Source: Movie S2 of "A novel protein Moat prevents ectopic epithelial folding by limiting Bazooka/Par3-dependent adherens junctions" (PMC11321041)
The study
The authors use live Drosophila embryos to ask how cell adhesion and contractile myosin set which ventral tissues fold inwards at gastrulation, and where the boundaries lie. They compare wild type with mutants of one gene.

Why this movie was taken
It is part of the basic description of normal, wild-type embryos, before the mutants are considered. It shows the surface of the anterior end of the embryo, tip to the left. The single grey channel is most likely E-Cad::GFP, the marker the text names for this set of movies; it labels spot adherens junctions as bright puncta and cell membranes as dim lines. On-screen arrows mark the stomodeum (green) and the ectoAMG, the ectoderm-origin anterior midgut (yellow). The printed clock (hh:mm:ss) runs from 00:00:00 to 00:54:30 over 110 frames, about 30 s apart; time zero is not defined in the caption. Scale bar 20 µm.

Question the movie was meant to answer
How do the cells in the two labelled regions move and change shape over time, and how do the regions compare in junction signal?

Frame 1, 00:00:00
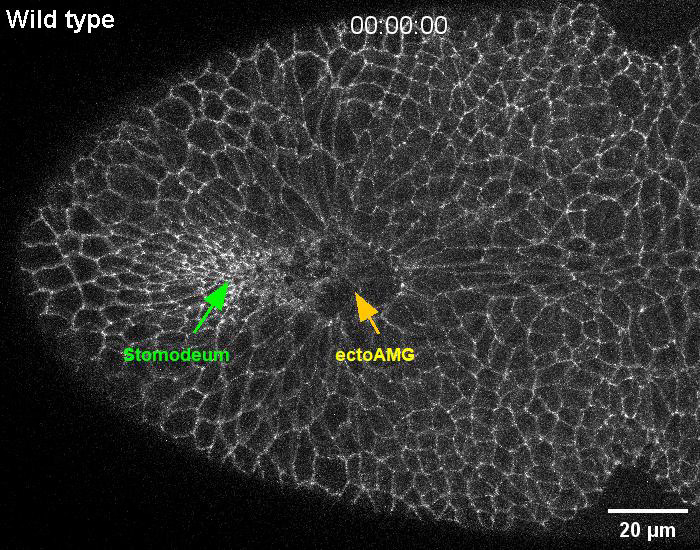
The ventral head epithelium of this gastrulating fly embryo is feeding gut precursors into the interior. E-cadherin joins each cell to its neighbours at spot junctions. In other folding epithelia, actomyosin pulling on such junctions shrinks the cells' outer faces, bending the sheet and stretching neighbouring cells. The ectoAMG will contribute to the anterior midgut, while the stomodeum, just anterior to it, forms foregut. The study asks how adhesion and myosin set which cells fold and where that territory ends; this wild-type embryo provides the reference.

Infolding at the ectoAMG already appears to be under way. Its cells sit around a dark depression with few resolvable outlines, and surrounding cells are drawn out toward it, including long, narrow cells along the midline behind it. Such radial stretching suggests inward pull, though a still frame cannot measure force. The stomodeal cells remain at the surface with small, tightly packed apices, which grade anteriorly into larger cells. Their E-cadherin puncta are far denser than elsewhere, probably partly because small apices crowd junctions together, perhaps also because these cells hold more E-cadherin. The ectoAMG looks much dimmer, but its junctions may simply have sunk below the imaged plane, so this comparison is provisional.

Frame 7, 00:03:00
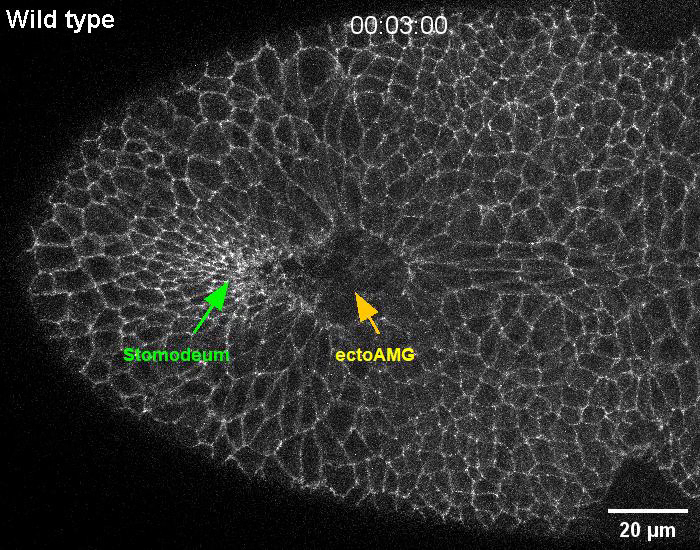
The ectoAMG is sinking further while the stomodeum still stays largely at the surface. Over three minutes the depression becomes darker and broader, its lateral rim sharpens, and the grainy E-cadherin signal between the two regions thins out. The most posterior of the crowded cells are therefore probably starting to tip over the lip and leave the imaged plane, although junction loss would look similar here.

The neighbouring epithelium remains joined to the pit and yields to it. Lateral head cells stay drawn into long wedges aimed at the depression, and stomodeal apices form a clearer fan of narrow cells converging on the same side. Such alignment fits tension passed from cell to cell through junctions, probably from myosin in the sinking cells, which is not labelled here. The stomodeum keeps its dense puncta throughout, so its high signal is a lasting state, whether from crowding or from more E-cadherin per junction.

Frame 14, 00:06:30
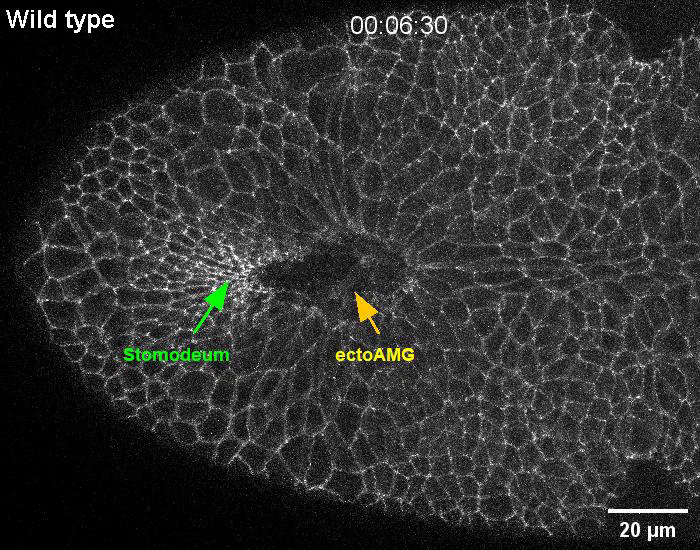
The infolding territory is spreading forward: the ectoAMG pit now reaches the edge of the stomodeum, its anterior lip advancing several micrometres in 3.5 minutes. The sparse, grainy junctions that lay between the two regions have mostly left view, leaving a dark, pointed cavity against dense stomodeal puncta. Those intermediate cells probably rolled inward as their neighbours sank. The sharp lip, with surrounding cells still drawn toward it, fits folding better than simple junction loss, though the cells cannot be followed below the surface.

The stomodeum stays at the surface but deforms. Its cells form a tighter fan of long, narrow apices converging on the lip, as expected if an inward pull acts through their intact junctions; active narrowing within the stomodeum could add to this. Its E-cadherin remains dense right up to the lip, so the two regions now meet at an abrupt step in visible junction signal. Depth still prevents a fair comparison of E-cadherin per junction.

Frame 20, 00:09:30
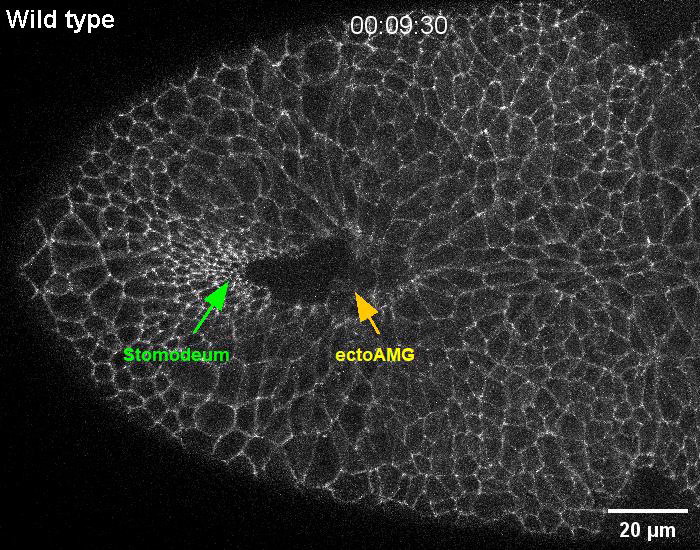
The ectoAMG pit is enlarging toward the stomodeum. Its anterior lip advances by about 5 µm or more in three minutes while the back of the deep cavity stays put, so the opening lengthens, widens from about 11 to 15 µm and nearly doubles in area. Behind it the grainy patch that was already there persists; it is probably ectoAMG tissue lying just below the imaged plane, still waiting to follow. Midline cells behind this patch remain long and aimed at it, as expected if the pull on them continues.

The stomodeum is now losing its most posterior cells from view. E-cadherin signal over the part nearest the lip holds until about 8 minutes and then begins to fall, while the flanks change little, so those cells are probably tipping over the lip. The cells left at the surface still form a fan, shorter than before, with small faces and dense puncta. Cells just anterior are elongated toward it. Active narrowing by stomodeal cells, probably through myosin, could contribute, but passive yielding to the growing pit would look similar. Smaller apices also crowd the junctions, so dense puncta need not mean more E-cadherin per cell. Beside them, large rounded head cells with faint outlines are probably in mitosis.

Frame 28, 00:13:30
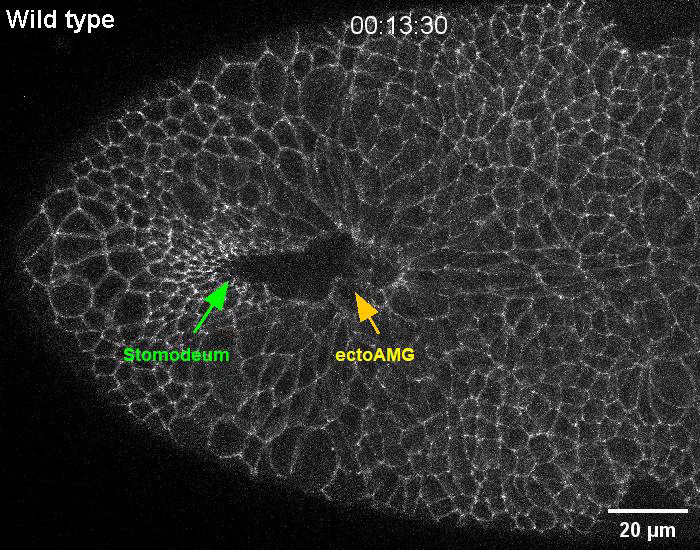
The stomodeum is beginning to feed into the fold: the pit's anterior lip advances about 4 µm into its dense mesh, mostly in the first 1.5 minutes, and narrows to a wedge. The outer edge of the mesh moves much less, so the most posterior stomodeal cells have probably tipped over the lip. The cells still at the surface keep their fan and their dense E-cadherin puncta right up to the edge, as expected if they fold inward with their junctions intact.

Lateral head cells remain drawn into long wedges toward the pit. Behind it, the dim, grainy patch is now bordered by brighter puncta, from which narrow midline cells radiate; the patch may be ectoAMG tissue partly below the imaged plane. This posterior rim has itself shifted forward by about 2 µm, toward the pit. Continued pull from the sinking tissue is likely, although tissue-wide extension could also lengthen the midline cells.

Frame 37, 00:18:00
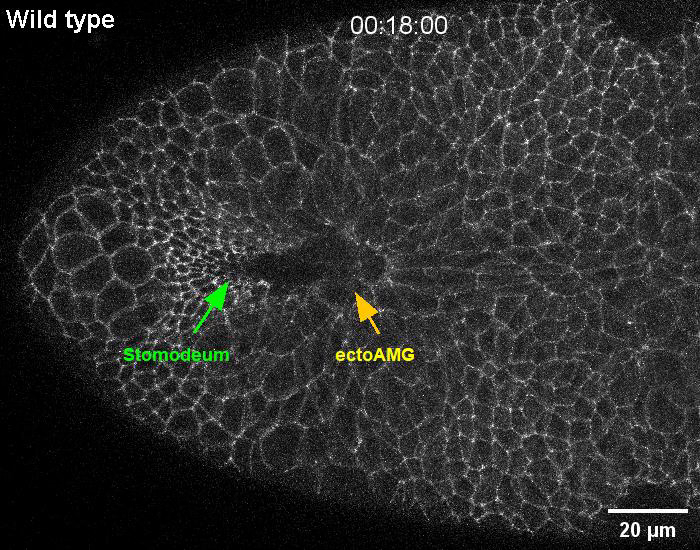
The ectoAMG opening is now closing in from its sides and from behind. The dark cavity falls to about half its area, its flanks approach each other, and the bright posterior rim is drawn forward by about 3 µm, with the long midline cells still attached and converging on it. The grainy patch inside that rim becomes gathered into a rounded lobe at about 15 to 16 minutes but gets no dimmer, so this movie does not show it sinking further; the rim has probably tightened around it. Traction from the internalised ectoAMG or pushing by the surrounding cells could each draw the edges together.

The stomodeum has not followed it in. The lip's advance stalls and by 18 minutes has slipped back about 3 µm, so my reading of stomodeal cells steadily feeding into the fold was premature. Its fan relaxes into a mesh of small, more even faces with clear outlines, as if the pull had eased locally. E-cadherin remains dense there, so strong junction signal alone does not make these cells invaginate now.

Large rounded cells, probably mitotic, now border the mesh anteriorly, and some lateral wedges have broadened. Their swelling may compact the stomodeum.

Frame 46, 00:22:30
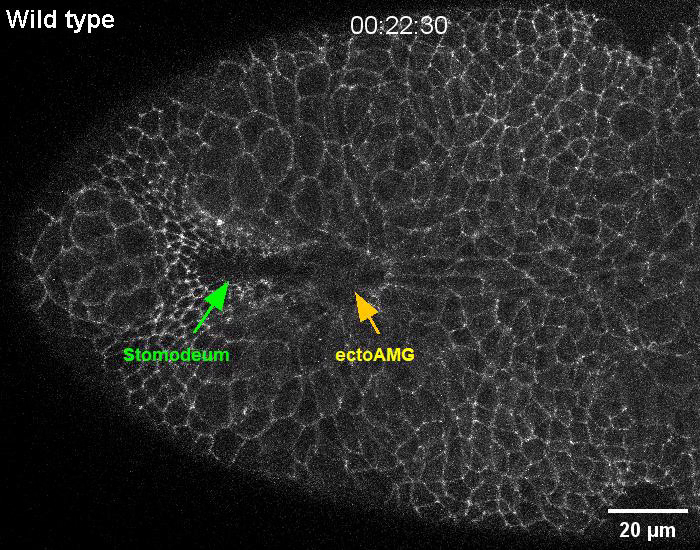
The stomodeum now starts to fold in: the earlier stall was a pause, not a refusal. Its lip keeps slipping back slightly until about 21:30, and then the central mesh drops from the imaged plane almost as a block. A stretch of small cells roughly 14 µm long fades within about a minute, losing some 40 per cent of its E-cadherin signal by 22:30, while the mesh on the flanks does not dim. A local loss with unchanged neighbours means the tissue sank, not that the focus shifted. The dense patch is therefore reduced to a crescent hugging the cleft. Because many cells go together, instead of passing one by one over an advancing lip, buckling or joint apical constriction fits better than slow rolling, though myosin is not visible. E-cadherin puncta stay dense on the remaining cells, as expected if junctions persist through bending.

The ectoAMG opening narrows to a slit as its flanks approach the midline, with large rounded cells now close to the cleft. Many lateral wedges have become broader, while midline cells behind stay elongated, so the pull is probably less radial than before.

The large anterior cells give way to fainter, often smaller outlines, probably because some have divided; their crowding may help push the stomodeum inward.

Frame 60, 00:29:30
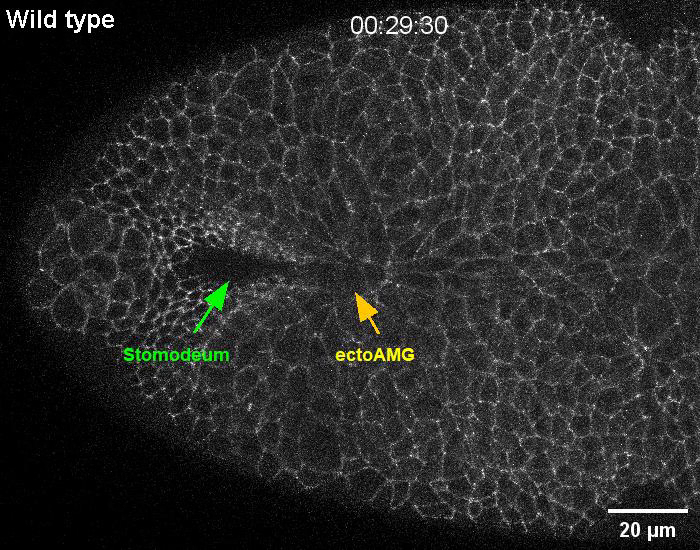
The stomodeum goes on folding in, but in bursts. Its anterior lip holds nearly steady until about 27 minutes, then advances 5 to 6 µm by 29:30 as the cavity widens into a wedge. Its small cells now form a U around this cavity, with those on the flanks lined up in rows toward it. They keep distinct E-cadherin puncta, so the sheet probably bends inward with its junctions intact. The strongest puncta thin out near the lip, perhaps as junctions tilt below the imaged plane.

The ectoAMG is meanwhile closing over at the surface. Its rounded posterior lobe persists to about 27 minutes, then collapses to a narrow seam, with flanking and midline cells converging on it. My suggestion that the pull was becoming less radial therefore no longer holds; inward traction, or lateral tissue pushing medially, could draw these cells in.

The large rounded cells beside the cleft give way to smaller outlines, probably after division, so their swelling is unlikely to drive this later advance.

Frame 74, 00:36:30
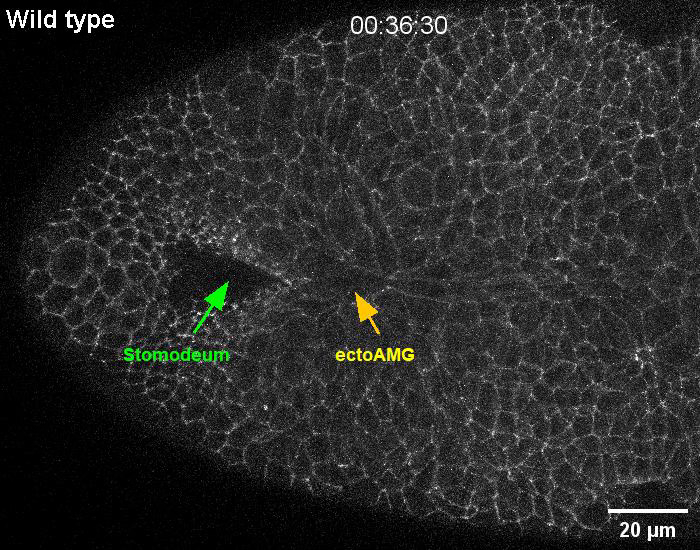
The stomodeum is now folding in as a distinct pocket, separate at the surface from the ectoAMG. Its opening roughly doubles in width, from about 8 to 16 µm, nearly all of it after 33 minutes; until then it barely enlarges and cell outlines near its front still show through. The widening goes mostly toward one flank, while the anterior lip moves forward by only about 1 to 3 µm overall. This again looks like a pause followed by a burst. Larger cells now lie almost directly against that lip, so most of the small stomodeal cells there have probably rolled inside, although some may have widened their apices. The cells left on the flanks keep coarse, bright E-cadherin puncta with few complete outlines, as expected if they are tilting over the rim with their junctions intact.

Behind the pocket, the flanking sheets meet at a pointed corner, replacing the slit that had run back toward the ectoAMG. The ectoAMG itself stays closed over, yet long, dimly outlined cells still converge on its seam. Continued traction from internalised tissue probably sustains their shape, though crowding from large rounded, probably mitotic neighbours could contribute. Because the cells at this seam are now largely covering tissue, their dim junctions cannot report E-cadherin in the buried ectoAMG.

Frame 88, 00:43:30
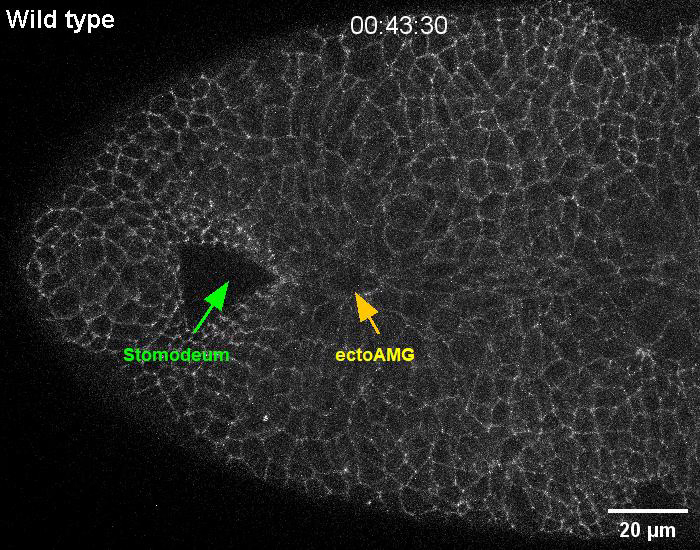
The stomodeum's pocket becomes broader and better defined instead of closing. Its opening widens from about 16 to 19 µm and gains roughly a fifth in area, mostly by about 39 minutes. Its length falls only slightly: the posterior corner stays within about 1 µm, while the anterior lip, after reaching its most forward point near 39 minutes, moves back about 3 µm. The flank cells now line a crisp rim beaded with E-cadherin puncta, so the folding sheet has probably kept its junctions. Further cells probably roll in over the flanks, while the anterior neighbours press the lip back; tension along the rim, perhaps from myosin, could sharpen it.

Anterior to the lip, large rounded cells change as it moves back. At least one lengthens and then resolves into two smaller outlines, as in a division, and a packed, dim cluster comes to lie directly against the lip. The growing area of this cluster could press the lip over the pocket.

The ectoAMG stays covered. The long cells that converged on its seam from the sides have become harder to make out and some look broader, so traction there has probably eased, although faint elongated cells persist along the midline behind.

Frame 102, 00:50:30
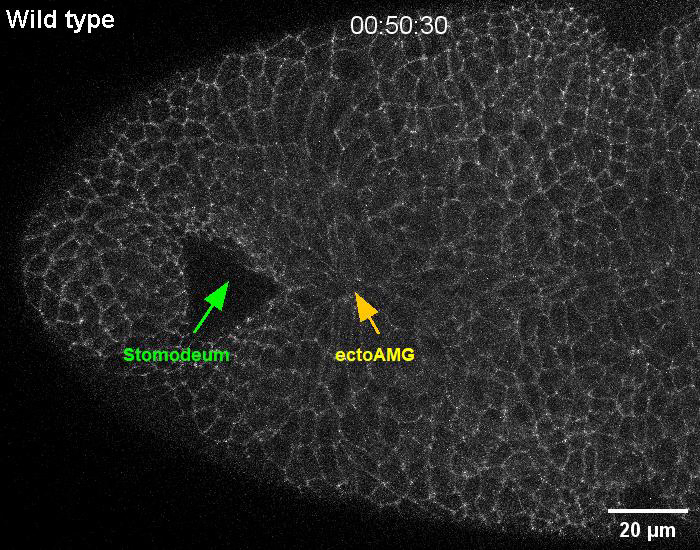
The stomodeum is folding in its flanks and its mouth is widening again. The anterior lip and posterior corner stay within about 2 µm, but the opening spreads across the midline from about 19 to 25 µm and gains roughly a third in area. One flank straightens from a bowed rim into an oblique edge, turning the opening into a sharper triangle. The belt of small, puncta-rich cells beside the mouth thins, gradually from about 46 minutes, and larger, dimmer cells come closer to the rim. The small cells have probably rolled into the pocket as a joined sheet, which would account for both the wider mouth and the thinner belt, although a slight focus change could also weaken their E-cadherin signal.

At the closed ectoAMG, some long, faint cells still point to the seam, but overall the surrounding outlines are much less radially arranged than while the pit was open. This supports the view that traction there has largely eased, although large rounded neighbours, probably mitotic, could also scramble the pattern. Lateral head cells farther out lengthen into parallel columns. The covering cells' dim junctions still say nothing about E-cadherin in the internalised ectoAMG.

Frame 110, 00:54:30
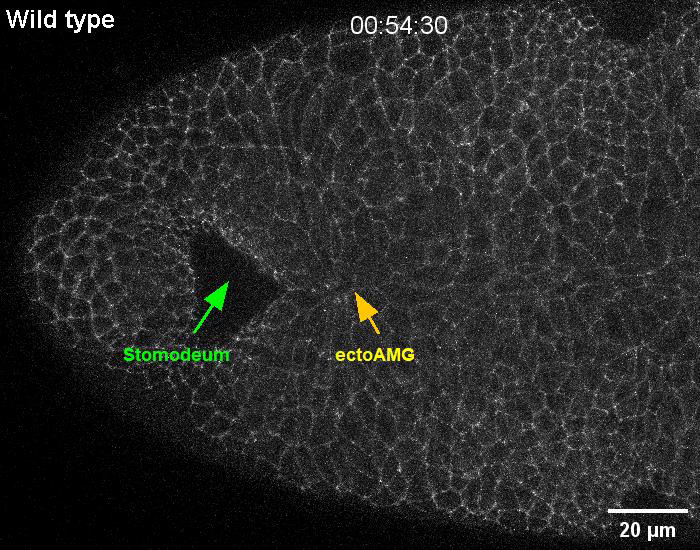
The stomodeum keeps its pocket open and goes on sharpening its rim at an almost unchanged size. The anterior lip and posterior corner both move back by about 2 µm, so the opening mostly shifts as a unit instead of closing. The bowed part of one flank straightens into an oblique edge beaded with E-cadherin puncta, and few small cells remain outside it. Those cells have probably rolled in with their junctions intact; rim tension, perhaps from myosin, could straighten the edge. Anterior to the lip, cells form curved rows around a dim cluster, which may be pressing the lip backward.

The ectoAMG remains covered. Lateral columns of long cells persist, but converging cells beside the seam become less distinct as large rounded, probably mitotic cells appear behind them on one side.

Overall, the ectoAMG sank early with sparse visible junctions, whereas the puncta-rich stomodeum folded later, in bursts. Depth and crowding still prevent a comparison of E-cadherin per junction.

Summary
The ventral head of this embryo feeds gut precursors inward as a jointed sheet: E-cadherin junctions tie folding cells to their neighbours, so pull in one place deforms tissue around it. Myosin probably supplies the force, but is not labelled.

The ectoAMG is already sinking at 00:00, with neighbouring cells drawn out radially toward it. Its pit reaches the stomodeum by 06:30 and is largest at about 11–12 minutes. It then narrows as its flanks approach and its posterior rim is drawn forward, and is almost covered over by 29:30.

The stomodeum stays longer at the surface as a crowded, puncta-rich patch. Its cells form a fan toward the pit, lose their most posterior members from about 8 minutes, and relax into an even mesh around 18:00 as the lip slips back. Between 21:30 and 22:30 a stretch of mesh roughly 14 µm long sinks almost as a block. Further bursts follow at 27:00–29:30 and after 33:00. By 36:30 the stomodeum has its own pocket, which goes on widening to about 25 µm at 50:30 and ends as a sharp-rimmed triangle at 54:30.

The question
The movie answers movement and shape clearly at the surface, and junction signal in part. The ectoAMG folds first, stretching its neighbours, then is covered over (by about 30 minutes). The stomodeum keeps small apices at the surface, then folds later and in bursts (21:30–36:30), and its mouth is still broadening at 50:30.

Visible E-cadherin puncta are far denser in the stomodeum than elsewhere: about four times as many bright puncta per area as in the trunk epithelium at 00:00. Puncta persist on the stomodeal rim to 54:30. Here the ectoAMG is already sunken, so depth alone could explain its dimness. The preceding wild-type movie of what matches as the same embryo helps: over roughly 4 to 16 minutes before this one starts, with ectoAMG membranes still visible at the surface, the stomodeum already has about three to five times as many bright puncta per area, and its brightest puncta stand out about 1.3 to 1.8 times more strongly. The ectoAMG has no more bright puncta than ordinary trunk epithelium. The difference is therefore probably real, though small stomodeal apices crowd the junctions and a slight tilt of ectoAMG apices could lower their signal. Depth sections would settle E-cadherin per junction.

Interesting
1. The stomodeum pauses, its lip slipping back until about 21:30, before a whole block of it sinks in about a minute. It may yield passively to the ectoAMG at first and fold by its own contraction or by buckling later. Confidence is high for the abrupt sinking, low for the cause. Imaging myosin with E-cadherin, and laser-isolating the stomodeum from the ectoAMG, would test this.

2. Large rounded cells, probably mitotic, border the stomodeum shortly before that sinking (18:00–22:30), and a dim cluster later adjoins its lip as it moves backward. Rounding or division could push on the fold. The timing is fairly clear, the cause speculative. A histone marker would confirm mitosis, and blocking these divisions, as in *string* mutants, would test their role.

3. The radial arrangement of cells around the ectoAMG outlasts its closure, then fades over the last 20 minutes without a clear return. Buried tissue may keep pulling for a while and then slacken, or divisions among the neighbours may scramble the pattern. Confidence is moderate for the fading, low for the force. Laser cuts beside the seam, with deep imaging, would distinguish these.

